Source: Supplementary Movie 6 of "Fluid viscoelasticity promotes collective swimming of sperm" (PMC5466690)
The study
The authors film bull (Bos taurus) sperm swimming in a shallow microfluidic chamber filled with one of three fluids: standard medium (low viscosity), a viscous Newtonian fluid (3% PVP), or a viscoelastic fluid (long-chain polyacrylamide, LC-PAM, made to mimic cervical mucus). They compare how sperm move alone and near one another.

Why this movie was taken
It belongs to a set of three close-up movies of single-sperm motility, one per fluid; this one is in viscoelastic LC-PAM (the matching figure panel uses 1%; the movie's concentration is not stated). One panel, greyscale, no fluorescent marker; the methods describe phase contrast, 10X objective, near a flat PDMS surface at 38.5 °C. The head is paddle-shaped, about 10 µm long, 5 µm wide and 1 µm thick, with one flagellum 50–60 µm long. According to the paper, the broad face of the head looks black and the narrow edge bright. 27 frames; no clock or scale bar in the two frames seen. The study recorded at about 18–20 or 180–190 frames per second; which applies here is not stated.

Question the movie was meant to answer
How do the head and flagellum of a single sperm move as it swims in viscoelastic fluid?

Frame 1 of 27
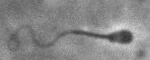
A bull sperm is a self-propelled cell with two working parts: a thin, paddle-shaped head carrying the packed DNA and acrosome, and one flagellum that drives it. Along the flagellum, dynein motors burn ATP to slide the microtubule doublets of the axoneme past one another, and regulated sliding becomes bends that travel from neck to tip, pushing fluid backward and the head forward. In sperm generally, the mitochondria-wrapped midpiece and its thick outer dense fibres make the proximal flagellum stiffer than the tip. In watery medium bull sperm often beat in three dimensions and roll, so the head shows its face and edge in turn. LC-PAM, like cervical mucus, stores elastic stress as well as resisting flow, and the movie asks how that reshapes the beat and the roll.

Here the head presents its broad face, dark throughout with no bright edge, so it probably lies nearly flat to the nearby surface. The proximal flagellum is almost straight, while its distal part holds opposing, tighter bends, as expected if the wave grows toward the flexible tip. The outer flagellum is fainter, mainly because it is thinner, but it can be followed for about 55 µm, close to its full length, into a small terminal bend. The dark patch beside that bend is background, not part of the cell. One frame cannot show whether the cell rolls or advances.

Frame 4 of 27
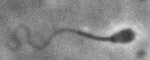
The flagellum is sending bends toward its tip while starting a new one at the neck, as expected when dynein-driven sliding switches sides in turn around the axoneme. The existing bends all shift away from the head by roughly 2–3 µm, scaling from the head's known length, and the proximal flagellum curves into a fresh bend opposite to the one ahead of it. The nearly straight proximal region noted earlier was therefore partly a phase of the beat, not stiffness alone.

As the neck swings to one side, the front of the head swings to the other: a small yaw, probably the head's counter-rotation to the flagellum's sideways force and torque. The head stays broad and dark with no bright edge, so there is no sign of rolling yet. It moves forward less than 1 µm, too little to separate swimming from beat-related wobble. Such small, smooth steps suggest the faster recording rate, covering only a fraction of one beat.

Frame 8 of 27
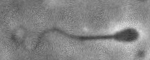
The flagellum carries the bend that began at the neck out along its length, and the stretch behind that bend straightens as the cell passes between two strokes. The low point of the bend moves roughly 10 µm away from the head while the crest ahead of it moves about 5 µm. The unequal travel probably reflects the new bend still developing. The thicker, darker first 13–14 µm or so is probably the midpiece; it now lies almost straight, with the sharper curves beyond it, as its stiffness would predict.

The established bends beyond it all travel about 7 µm when measured along the flagellum's own length. The outermost crest nevertheless hardly shifts in space, because the distal flagellum is folded and a bend there runs largely sideways. As the neck straightens, the head's yaw reverses and its long axis turns back toward that of the flagellum. Neck and head tip both move forward about 1.5–2 µm past a stationary particle, so the cell is advancing, though one part-beat cannot give an average speed. The head stays broad and dark: it rocks within its own plane without rolling. The faint distal flagellum can still be followed through a trough and a crest almost to its tip, so no part clearly leaves the plane, though modest depth changes could go unseen.

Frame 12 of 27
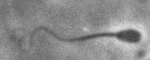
The axoneme has switched sides again: the neck starts a bend in the opposite sense to the previous one, while that bend and the crest beyond it travel on toward the tip by about 7 and 5 µm. Alternating dynein activity on opposite sides of the axoneme probably produces this reversal. The bends deepen along the flagellum, from about 2 µm across at the gently arched midpiece to nearly 5 µm at the next bend and about 10 µm between the last crest and trough, which supports a wave that grows as the flagellum becomes more flexible.

The neck swings one way and the head's front swings the other, opposite to the earlier yaw. The head was level near frame 1 and passed level again, turning the other way, near frame 10, so half a beat takes about 9 frames and a full beat about 18, or roughly 10 Hz if the faster recording rate applies.

The head advances another 1 µm or so and stays broad and dark, so it has reversed its yaw without visible rolling. The outermost bend is running off the end of the flagellum, close to a dark patch that has stayed put while the cell advanced, so the patch is background rather than the tip.

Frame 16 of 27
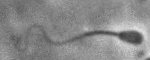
The flagellum is now carrying its newest bend off the neck and strengthening the whole wave. The midpiece arch deepens by about 1 µm and its peak shifts 3 µm away from the head, so the midpiece is stiff but actively bends. The trough beyond and the distal crest each move roughly 3 µm tipward. The height between them grows from roughly 5 to 7.5 µm while their distance along the body stays near 10 µm, so the wave grows and its limbs steepen toward the thinner, more flexible tip. Drag and stored elastic stress in the LC-PAM probably contribute, though this movie alone cannot separate them from flagellar stiffness.

Past the distal crest, a faint reverse bend turns the end of the flagellum back up, close to the stationary dark patch but separate from it. Followed to the end of that bend, the flagellum measures about 60 µm, its expected full length, so almost the whole cell is in view.

The head's front swings further from the midpiece arch while the cell advances another 1 µm. Its broad face stays dark, still without rolling.

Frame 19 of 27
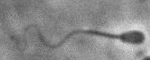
The flagellum is passing its newest bend from the stiff midpiece to the thinner principal piece, where the bend sharpens. The arch's peak moves about 7–8 µm tipward and now lies roughly 16 µm from the neck, just beyond the probable midpiece, which straightens behind it. The trough and distal crest each shift only about 2 µm in space but travel 5–6 µm along the flagellum, partly up and down its steep limbs. The arch therefore closes on the trough, their spacing falling from about 17 to 12 µm, while the trough-to-crest height grows to about 9 µm. The bend thus runs fastest along the midpiece and slows once it enters the principal piece, which favours the change in flagellar stiffness as one cause; LC-PAM's resistance may add to it.

The neck swings back and starts to curve the opposite way, probably as dynein activity switches sides again. The head's yaw reverses and its axis levels, about 9 frames after it last passed level, in step with the estimated 18-frame beat. The cell advances about 0.7 µm with its broad face still dark, so it again yaws without visible rolling.

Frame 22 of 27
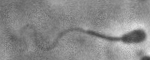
The axoneme has now built the opposite bend that was only starting before: the midpiece bows the other way, with its low point about 3 µm behind the neck. The head and midpiece were last in this phase around frame 4, so they have completed roughly one full beat, supporting the 18-frame estimate (about 10 Hz if the faster recording rate applies).

The older bends each move about 2–3 µm tipward, so the arch and trough stay about 12 µm apart. The arch-to-trough height still grows from about 6.5 to 8.5 µm, suggesting active bending continues in the principal piece. Drag and elasticity of the LC-PAM may limit how far these bends spread.

The neck drops almost 1 µm while the head's front swings the other way, turning the head smoothly by roughly 10–15°. The cell advances about 0.7 µm. Its face stays broad and dark over the whole beat, so yaw without visible rolling now looks like its regular pattern. The outermost reverse bend is gone: it had been travelling steadily and was already near the tip, so it has probably run off the end, leaving the distal crest as the last bend. A second object as dark as this sperm's head edges past 8–9 µm to one side, moving the opposite way; it may be another sperm's head, and this cell does not visibly change its beat.

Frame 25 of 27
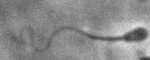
The flagellum is carrying its newest bend down the midpiece while the growing wave folds the distal flagellum more tightly. The midpiece's low point shifts almost 3 µm tipward, leaving the front of the midpiece straighter. A sharper turn appears about 13–14 µm from the neck, where the thick, dark stretch ends. The bend is probably reaching the more flexible principal piece, as the opposite bend did about half a beat ago.

Farther out, the arch and trough move about 3 µm tipward, but the distal crest stays almost still in space. The trough-to-crest spacing therefore falls from about 8 to 5–6 µm, making a narrow hairpin. Measured along the flagellum, however, all three bends travel about 4–5 µm and the trough and crest stay roughly 13 µm apart. The hairpin therefore comes mainly from steep limbs folding together, with little crowding of the bends along the axoneme. Falling stiffness and LC-PAM resistance could both favour such folding. The limb beyond the crest is now clearer and ends well ahead of the stationary dark patch, so the rear of the flagellum has moved forward with the cell.

The cell advances nearly 1 µm. Its head swings a little further and then begins to turn back, ending at nearly the same yaw, broad face still dark, without visible rolling.

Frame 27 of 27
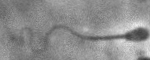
The flagellum is carrying the newest bend out of the presumed midpiece, which straightens behind it as the cell moves between strokes. The bend's low point moves 5–6 µm to about 13 µm from the neck, close to the end of the thick, dark stretch. That stretch has ended about 13–16 µm from the neck throughout, whichever way it was bent, as expected of a fixed structure such as the midpiece. In space the arch ahead moves about 3 µm and the trough and last crest 1 µm or less. Along the flagellum each of these bends travels about 3.5–4 µm, so they keep their pace into the outer flagellum; they seem to stall because the distal limbs are now nearly upright.

As the neck swings back by almost 1 µm, the head's yaw reverses again and it begins to level. The cell advances under 1 µm, bringing the total to roughly 7 µm.

Across about one and a half beats, this sperm rocks its broad, dark face without visible rolling, suggesting a nearly planar beat. Whether viscoelasticity, viscosity or the nearby surface suppresses rolling cannot be told from this cell alone.

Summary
Dynein motors slide the sperm's axonemal microtubules, first on one side and then the other, launching alternating bends that travel tipward and push the cell head-first. No clock is shown; at the faster recording rate (assumed here), 27 frames last about 0.14 s.

The flagellum began one neck bend by frame 4 and passed it tipward by frame 8. It launched the opposite bend at frame 12, deepened it at frame 16 and handed it to the thinner principal piece at frame 19. By frames 22–27 it was repeating the first stroke. Head and midpiece repeat after about 18 frames and the whole flagellar shape after about 17 (roughly 0.1 s, 10–11 Hz), giving about 1.5 beats in all.

The head rocked through nearly 30° opposite to the neck, its broad face dark throughout. The cell advanced about 7 µm, or some 4–5 µm per beat, roughly 50 µm/s. Bends grew from about 2 µm across at the midpiece to about 10 µm near the tip. Beyond the midpiece they ran along the flagellum at a nearly constant 1.6 µm per frame (about 300 µm/s) and off its end.

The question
The movie answers this well for one cell over a short time. This sperm swims forward with its head's broad face in view, rocking from side to side as alternating bends travel from a gently arching midpiece into a tightly folding distal flagellum. Yaw peaks near frames 5, 15 and 24 and is level near frames 1, 10 and 19–20. No frame shows the bright edge of a rolling head, and the flagellum can be followed for almost its full 60 µm, so the beat looks nearly planar. The companion movies make this absence meaningful: in standard medium the head flashes bright and narrows repeatedly, whereas the sperm in viscous PVP keeps its dark broad face much like this one. Loss of rolling therefore does not require elasticity in these examples. In other bovine work, rising viscosity and viscoelasticity both suppress rolling, viscoelasticity more strongly [PMC8387022], and bull sperm within 1 µm of a wall can slither even in thin medium [PMC4667638]. A slow or occasional roll could be missed in 1.5 beats.

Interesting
First, the distal bends seem to stall but do not. From frame 22 to 27 the proximal arch moves about 6 µm in space, the next trough about 3 µm and the distal crest about 1 µm, yet each travels 7–8 µm along the flagellum. The growing wave folds the flagellum into upright limbs, so bends run sideways. I am confident of this; whether tapering stiffness, distal dynein drive or fluid load sets the growth is open.

Second, the sperm in PVP also shows a growing, folding wave, but its largest bends are about twice as tall (20 against 10 µm) and spread more widely. LC-PAM's elasticity may restrain the wave, but these are single cells and the fluids may differ in viscosity; many cells at matched viscosity would test it.

Third, the midpiece itself bends, reversing between frames 16 and 22 as the head yaws, and bends cross it about twice as fast as the rest of the flagellum. The head may be turned by active neck bending, passive torque balance or both; neck-angle tracking with a mechanical model could test it. Finally, an object as dark as a sperm head passes the other way 8–9 µm to one side from about frame 16. The beat shows no obvious response, but so brief a pass says little about interaction.

